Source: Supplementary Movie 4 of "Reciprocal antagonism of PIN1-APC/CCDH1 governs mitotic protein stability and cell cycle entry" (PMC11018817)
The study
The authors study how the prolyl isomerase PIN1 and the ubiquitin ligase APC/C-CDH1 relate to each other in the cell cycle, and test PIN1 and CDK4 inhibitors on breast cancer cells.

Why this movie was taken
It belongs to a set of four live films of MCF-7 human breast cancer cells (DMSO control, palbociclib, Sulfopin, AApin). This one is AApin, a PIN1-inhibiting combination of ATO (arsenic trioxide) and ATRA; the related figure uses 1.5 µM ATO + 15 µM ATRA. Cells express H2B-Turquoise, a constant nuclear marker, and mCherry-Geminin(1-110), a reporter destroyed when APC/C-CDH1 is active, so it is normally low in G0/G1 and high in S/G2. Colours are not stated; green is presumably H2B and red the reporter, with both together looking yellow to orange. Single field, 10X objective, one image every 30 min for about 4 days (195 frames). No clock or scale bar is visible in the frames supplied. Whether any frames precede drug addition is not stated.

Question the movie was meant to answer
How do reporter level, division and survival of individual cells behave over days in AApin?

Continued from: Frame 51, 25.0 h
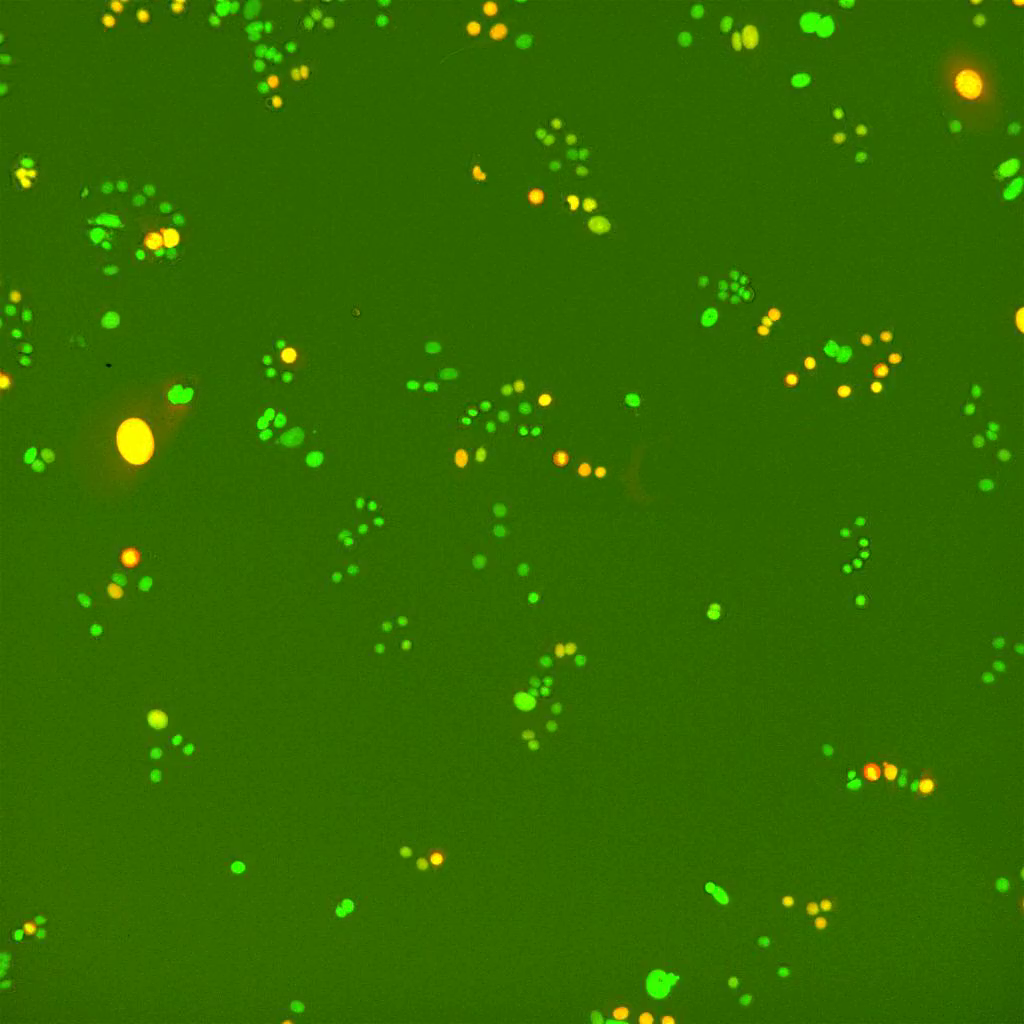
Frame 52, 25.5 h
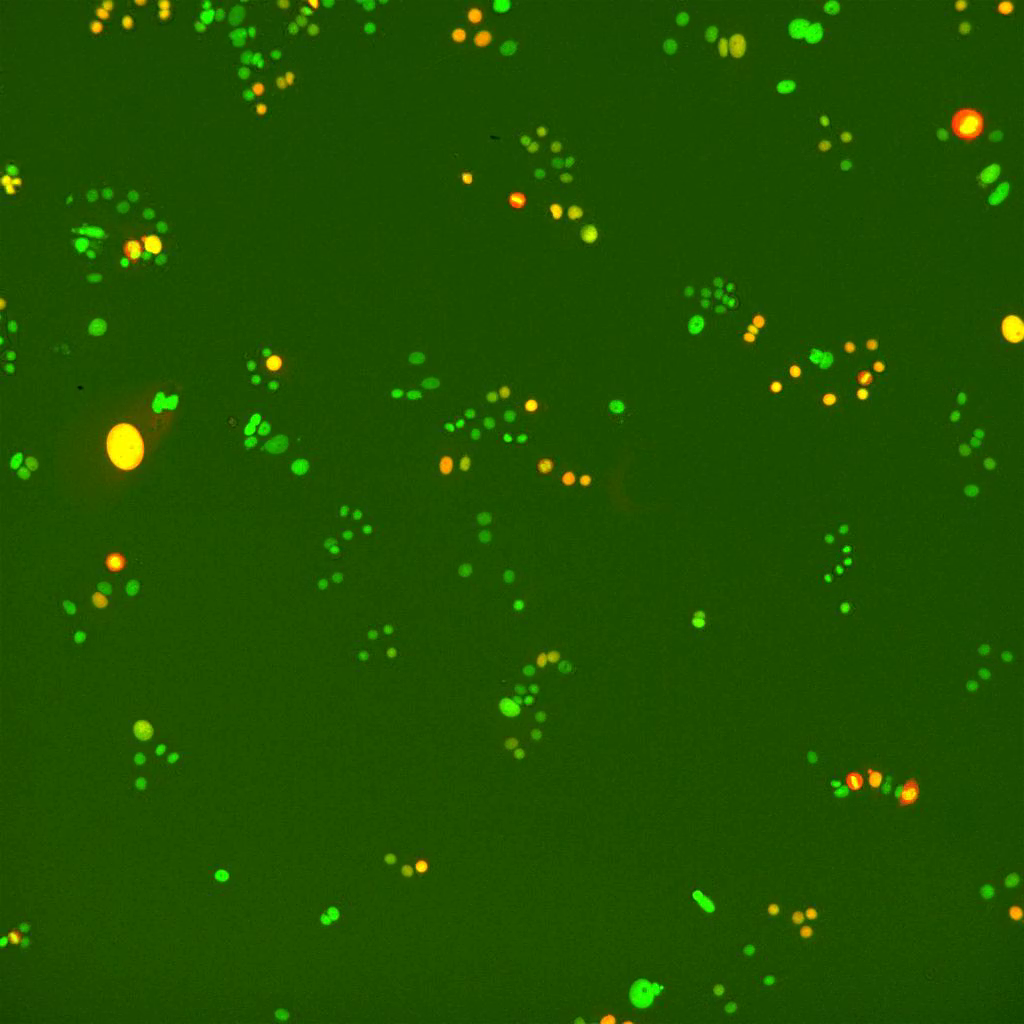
Mitotic entry continues straight through the disturbance. The very large, Geminin-rich cell at the upper right has rounded up, and reporter now surrounds a compact chromatin plate. Its envelope has therefore broken down, with APC/C not yet destroying Geminin. Its size suggests it is polyploid, so missegregation is a real risk. The right-hand cell of the lower-right row now also has reporter throughout its body, consistent with mitotic entry, and an upper-central cell has a clear metaphase plate.

Most other nuclei keep their reporter state, including the giant, so no abrupt Geminin loss follows the possible addition. That is uninformative about PIN1 so soon, because its loss and any APC/C-CDH1 activation would probably take hours.

Background fluorescence falls partway back and the field shifts slightly again without obvious new cell loss. Medium or optics may be settling after handling, or display scaling may have changed; drug addition remains an inference.

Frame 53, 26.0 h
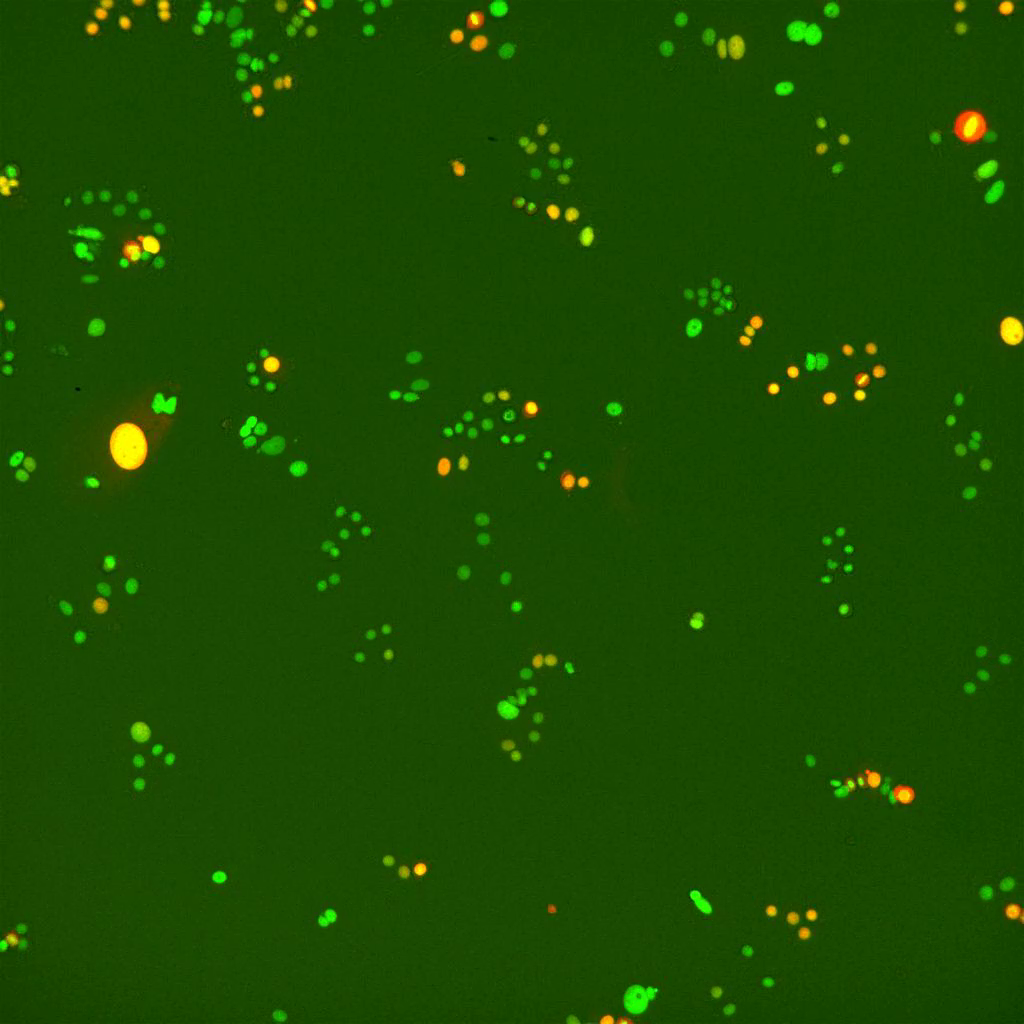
The cells complete mitosis on schedule after the disturbance. The upper-central metaphase cell and a Geminin-rich cell near the field's centre have each become two small sisters with little reporter, and the left member of the lower-right row has separated its chromatin. Exit within a frame or so implies the checkpoint is satisfied and APC/C destroys Geminin normally. Entry also continues: a top-edge cell now has reporter around condensed chromatin, and the right end of the row has rounded up fully. The large upper-right cell still holds its plate, as yet an unremarkable delay.

Two central cells without visible Geminin also appear mitotic, one with ring-like condensed chromatin and one with a compact double mass, reinforcing that low reporter alone does not prove G1.

The Geminin-rich mitotic cell at the left has lost its reporter but shows one compact chromatin mass. Stacked sisters or failed division are both possible. A small nucleus newly beside the giant probably drifted in, though a displaced sister cannot be excluded.

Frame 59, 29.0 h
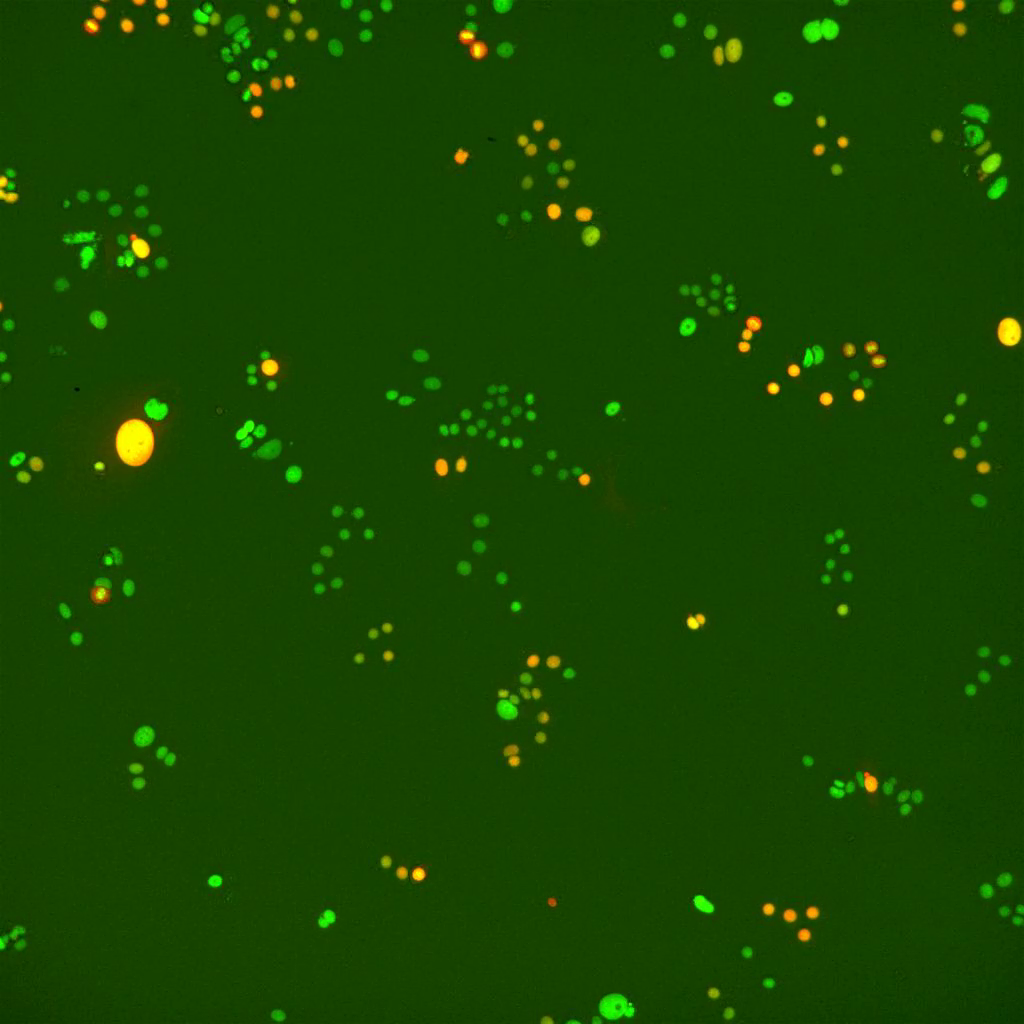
The large upper-right cell now pays for its size. It held its plate until 27.5 h, began losing Geminin by 28 h, and leaves irregular, lobed chromatin masses instead of two clean nuclei. About 2.5 h in mitosis suggests a checkpoint delay, then APC/C activation and exit with missegregation, more likely from polyploidy than drug.

Ordinary cells still divide promptly: the Geminin-rich cells near the centre, the right-hand metaphase cell and the right end of the lower-right row all leave reporter-poor daughters. Low-reporter central cells also condense, separate chromatin and divide, confirming their weak reporting. The possible failed division at the left remains ambiguous, its chromatin now loosened into uneven lobes, while its neighbour enters mitosis.

Geminin also climbs in the isolated right-of-centre pair and several lower-central cells, so APC/C-CDH1 can still switch off. Roughly four hours after the possible addition, neither G1 arrest nor widespread Geminin loss is visible.

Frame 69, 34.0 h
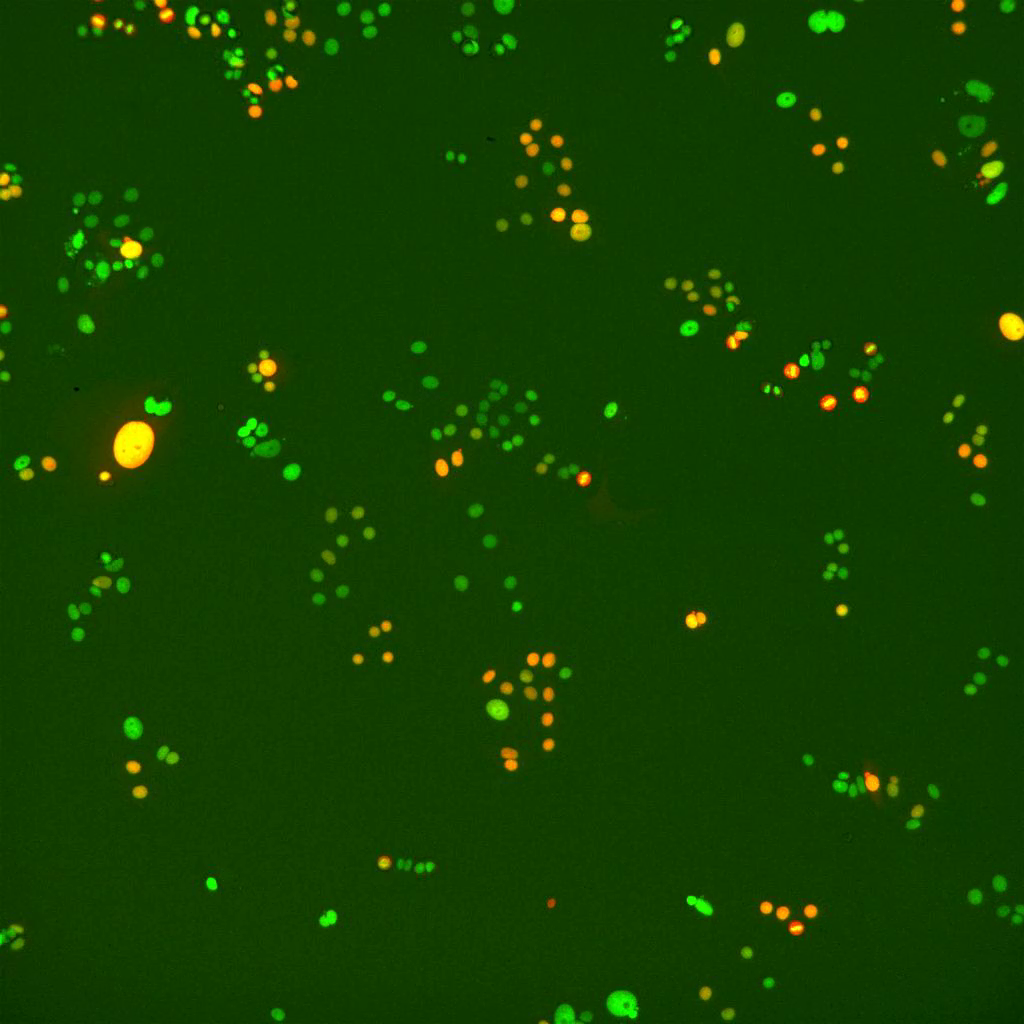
Nine hours after the possible addition, cells are still inactivating APC/C-CDH1 and presumably entering S phase. Low-reporter nuclei in the left-centre group and the cluster right of upper centre gain Geminin gradually over several hours, unevenly even among neighbours. The four small nuclei just below the left-centre group and many lower-central cells strengthen theirs. This argues against a rapid G1 block, though some cells may have committed to S phase earlier.

Mitosis is equally active. Two cells of the bottom row give four reporter-poor daughters by about 31.5 h while the third rounds up, and several right-hand cells now show metaphase plates within Geminin-filled cells.

The large upper-right cell survives its abnormal division so far: its lobed chromatin has spread into two broad, dim nuclei with small H2B fragments nearby, probably micronuclei. The large lower-central cell that skipped mitosis shows a faint Geminin return, perhaps the start of endoreplication. The giant still holds its reporter.

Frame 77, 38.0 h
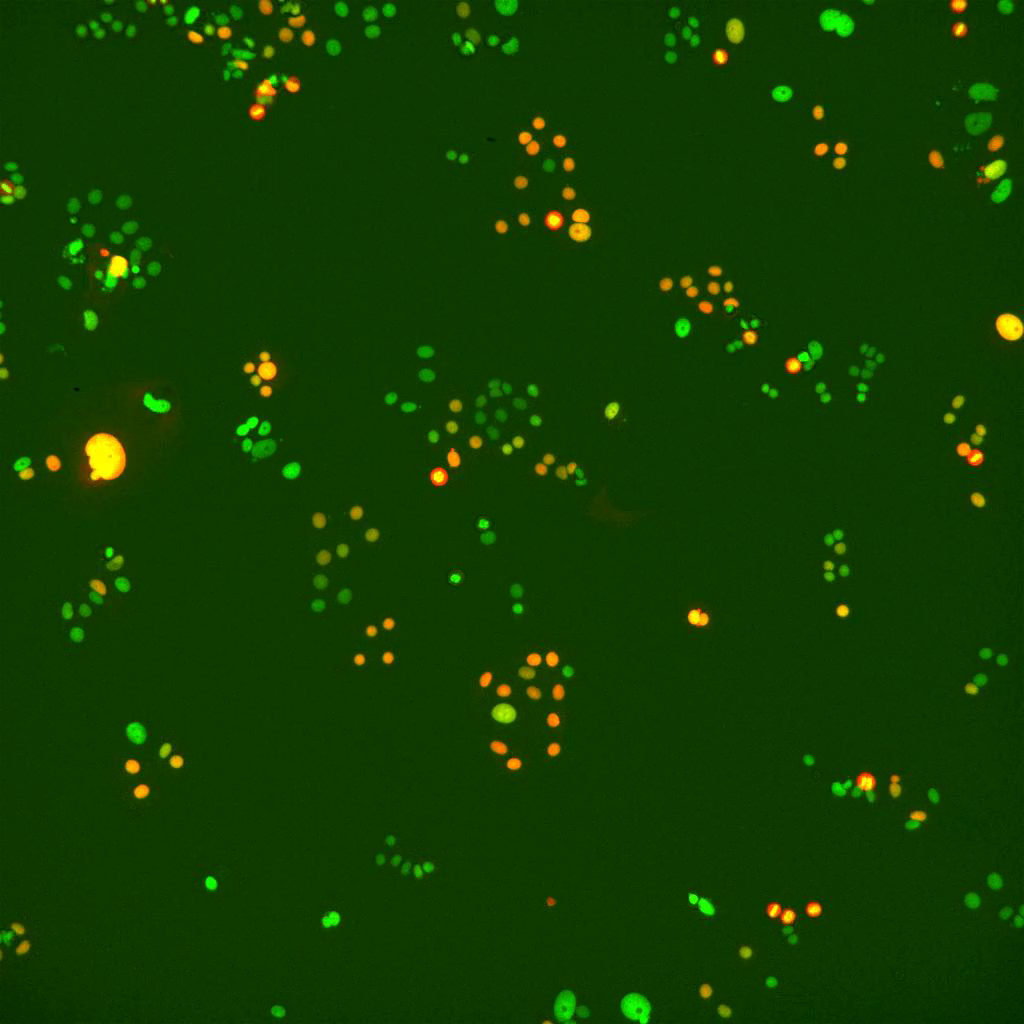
Mitosis is slowing in some ordinary-sized cells about 8-13 h after the probable addition. One right-hand cell, condensed since about 33 h, still holds Geminin around its chromatin 5 h later, although its neighbours have divided. A large upper-central cell and one in the lower-right cluster look mitotic from about 35.5 h, and the three remaining lower-right sisters from about 35-36 h; all remain Geminin-filled. The checkpoint is probably restraining APC/C-CDC20. Arsenic is known to arrest cells in mitosis, partly by disturbing microtubules (PMC5492438), so this could be an early AApin effect; spindles are not imaged here. The block is incomplete: the bottom row's third cell divided by about 36 h.

S-phase entry persists, because Geminin keeps climbing in the left-centre group and the cluster right of upper centre. The large lower-central nucleus also gains reporter, strengthening the case for endoreplication after skipped mitosis.

The giant's nucleus becomes deeply indented beside the small Geminin-positive nucleus by 38 h, perhaps from pressing or envelope deformation, but keeps its reporter.

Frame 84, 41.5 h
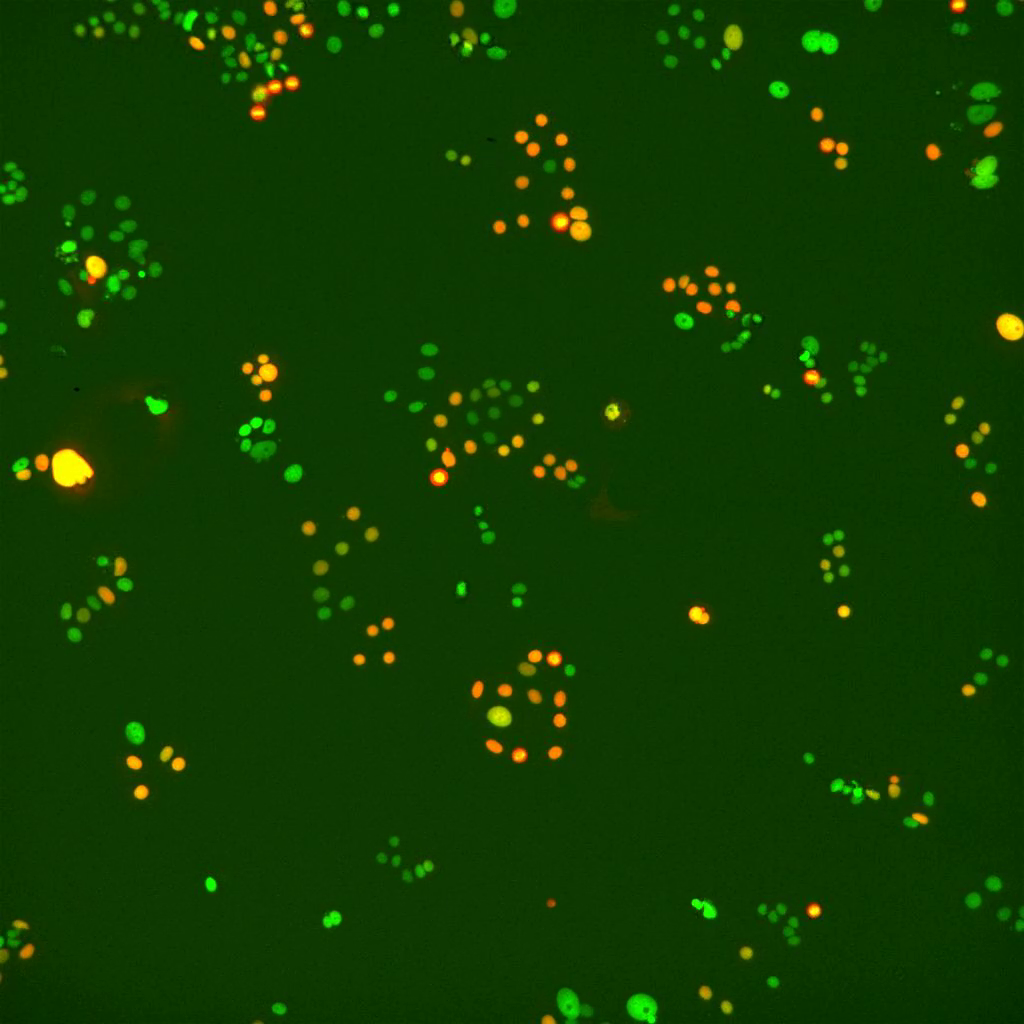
Mitotic delay is now clearer but uneven, so it is a slowed exit in many cells rather than a uniform block. Two of the three lower-right sisters lost Geminin and divided by about 39 h, roughly 3 h after rounding, while the third is still Geminin-filled after about 5.5 h. The upper-central cell has held for about 6 h, the right-hand cell for about 7.5 h, and one near the centre-left plus a plate at upper left for at least 3.5 h. Their APC/C-CDC20 is probably still checkpoint-restrained, possibly by arsenic acting on spindles; neither PIN1 loss nor APC/C-CDH1 activation is shown. Other mitotic cells, including several at the top and right edge, gave reporter-poor pairs on time.

Entry continues: two lower-central cells have rounded up, and a weakly reporting cell right of centre shows clumped chromatin in a faint reporter halo from 41 h, an abnormal mitosis or early death. Geminin still rises in the left-centre group.

A large upper-right nucleus fades without visibly dividing, a possible mitotic skip. The giant's deep notch has changed shape, so its envelope deforms without losing reporter.

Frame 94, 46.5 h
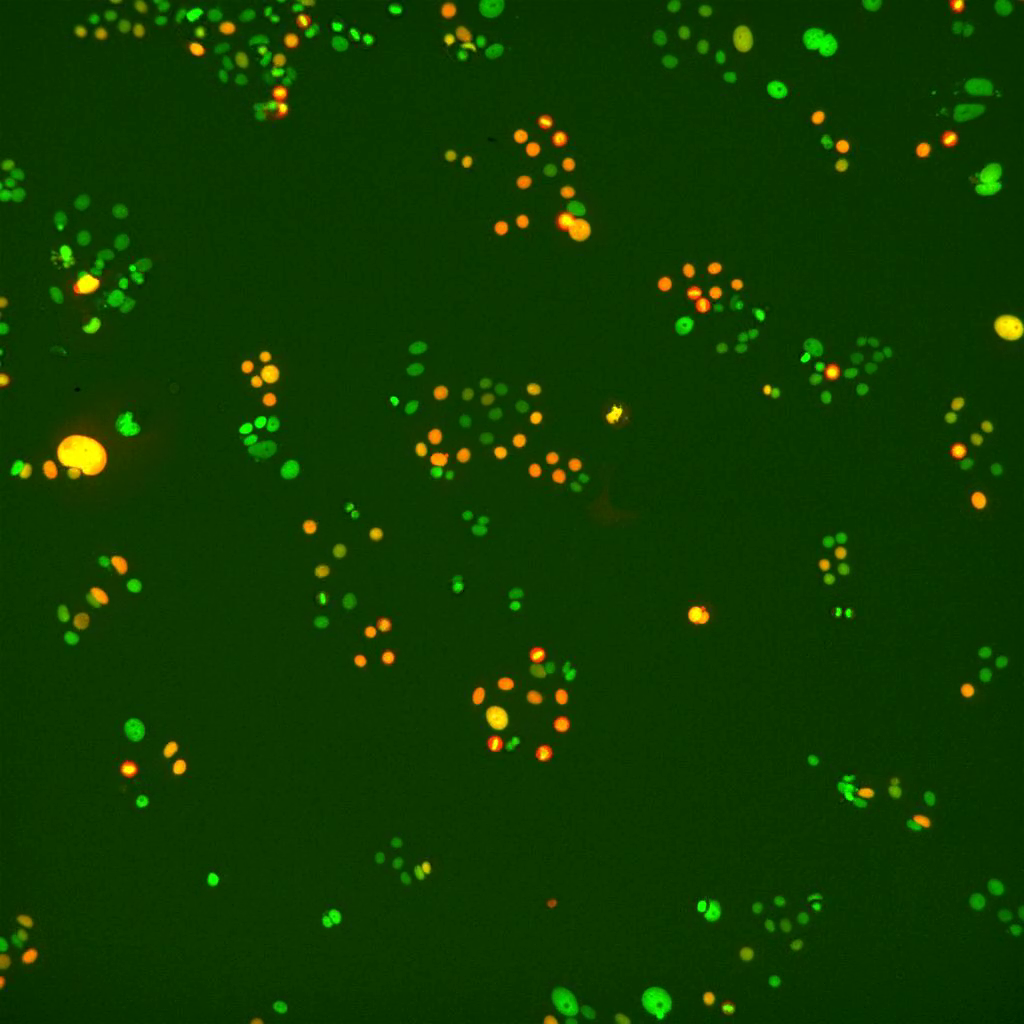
Mitotic entry is vigorous some 21 h after the probable addition, and several delayed cells prove able to leave. The cell at the centre-left of the central group held its Geminin until 43 h, then separated its chromatin by 44 h, about 6 h after it was first seen in mitosis. The third lower-right sister lost reporter by 42.5 h, leaving closely spaced crescents of chromatin. Their checkpoint arrest was therefore reversible, although delayed exit may still missegregate. The right-hand cell stays Geminin-filled after about 13 h, and the large upper-central cell after about 11 h.

Many gradual Geminin accumulators now reach mitosis: plates appear in the upper-central group, the cluster to its right and the lower-central ring, where two earlier entrants have left reporter-poor pairs. One lower-left cell lost Geminin but shows a single ring-like mass, so failed division or stacked sisters are possible.

The large lower-central nucleus keeps gaining reporter, supporting endoreplication. The giant's notch opens and its nucleus rounds out, so the indentation was reversible. The clumped cell right of centre loses its faint halo but stays one irregular mass, so a prolonged abnormal mitosis or death both remain possible.

